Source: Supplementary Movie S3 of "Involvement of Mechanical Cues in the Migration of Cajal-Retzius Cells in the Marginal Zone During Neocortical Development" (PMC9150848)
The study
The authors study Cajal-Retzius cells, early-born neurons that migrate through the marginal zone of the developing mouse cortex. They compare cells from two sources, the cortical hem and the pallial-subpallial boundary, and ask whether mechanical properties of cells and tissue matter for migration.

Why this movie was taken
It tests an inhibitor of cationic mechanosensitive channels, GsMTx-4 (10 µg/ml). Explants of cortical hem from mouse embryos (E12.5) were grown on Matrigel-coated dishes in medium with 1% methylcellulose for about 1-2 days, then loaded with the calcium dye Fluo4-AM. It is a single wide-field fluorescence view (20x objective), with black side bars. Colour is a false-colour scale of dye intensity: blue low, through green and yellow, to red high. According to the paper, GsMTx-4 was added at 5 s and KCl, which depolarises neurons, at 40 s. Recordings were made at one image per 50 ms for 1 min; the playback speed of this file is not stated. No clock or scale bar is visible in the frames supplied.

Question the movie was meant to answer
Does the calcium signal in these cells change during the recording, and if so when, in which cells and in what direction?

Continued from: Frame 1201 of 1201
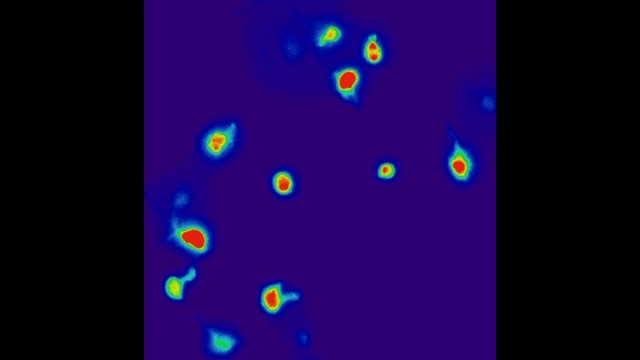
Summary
These neurons, probably mostly Cajal-Retzius cells from the cortical hem, set cytosolic calcium by balancing entry through channels against pumping and exchange. Fluo4 reports that balance, but also bleaching, focus and stray light. From 0 to about 5.6 s the cells fired no transient and their signal drifted down together. A brightening from 5.7 s, shared by empty substrate and fading over about 3 s with a second flicker at 6.3 s, probably marks GsMTx-4 delivery rather than calcium entry. From about 8.7 s all cells brightened slowly, peaking near 13–15 s, then declined together until 47.7 s without any abrupt drop. Nothing visible followed the stated KCl time of 40 s. A second, stronger shared brightening began at about 47.8 s and probably marks the real addition. As the substrate darkened, every measurable soma rose from 48.9 s to a peak near 50–51 s, as expected if depolarisation opened voltage-gated calcium channels, although a sharper focus clearly contributed. Their signal partly relaxed by 60 s. Somata and processes kept their overall form throughout.

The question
The movie answers this partly. The clearest lasting change is upward: every measurable soma rises after 48.9 s (frames 979 to about 1018), probably in response to KCl. Part of it is redistribution, because centres brighten while rims dim and outlines narrow; summed over the soma and rim, the unsaturated cells gain only about a fifth. By 60 s the tapered, small round, round and blunt-process somata still have stronger centres than at 22.5 s (frames 451 and 1201), but in narrower outlines and with no clear gain in summed signal, and the bulb-ended and out-of-focus cells show no net gain. GsMTx-4 produces no distinct fall: after the disturbance the cells first brighten slowly (frames 172 to about 280), then decline in a way that bleaching could explain. The jumps at frames 118 and 961 are mainly optical. The absence of transients also says little about the drug, because in whole-hemisphere explants Cajal-Retzius neurons fired only about five calcium spikes per hour (PMC10455361). Saturation, focus change and the lack of an untreated recording prevent any firm conclusion about resting entry through mechanosensitive channels.

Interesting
First, all measurable cells reach half of their late rise within about 0.3 s of one another (49.2–49.4 s), although KCl must cross viscous medium to reach scattered cells. Either flow swept the whole field, or the focal plane moved. Confidence in the timing is high, in its cause low. Adding medium without KCl, and ratiometric or confocal imaging, would separate them.

Second, the small round cell without a visible process gains a hot core after KCl, and its summed signal rises by roughly a quarter. If this is calcium entry, it may be an excitable neuron that is newly born or has withdrawn its process; sharper focus is the main alternative. Confidence is low to moderate. Calcium-free medium or a voltage-gated channel blocker should abolish a real rise, and staining for reelin or p73 would identify the cell.

Third, the elongated upper cell keeps two hot spots separated by a dimmer band, clear at 60 s and partly visible at baseline. This could be uneven dye or organelles, or two tightly apposed cells. Confidence in the pattern is moderate, in its meaning low. Nuclear and membrane dyes with confocal sections would decide.

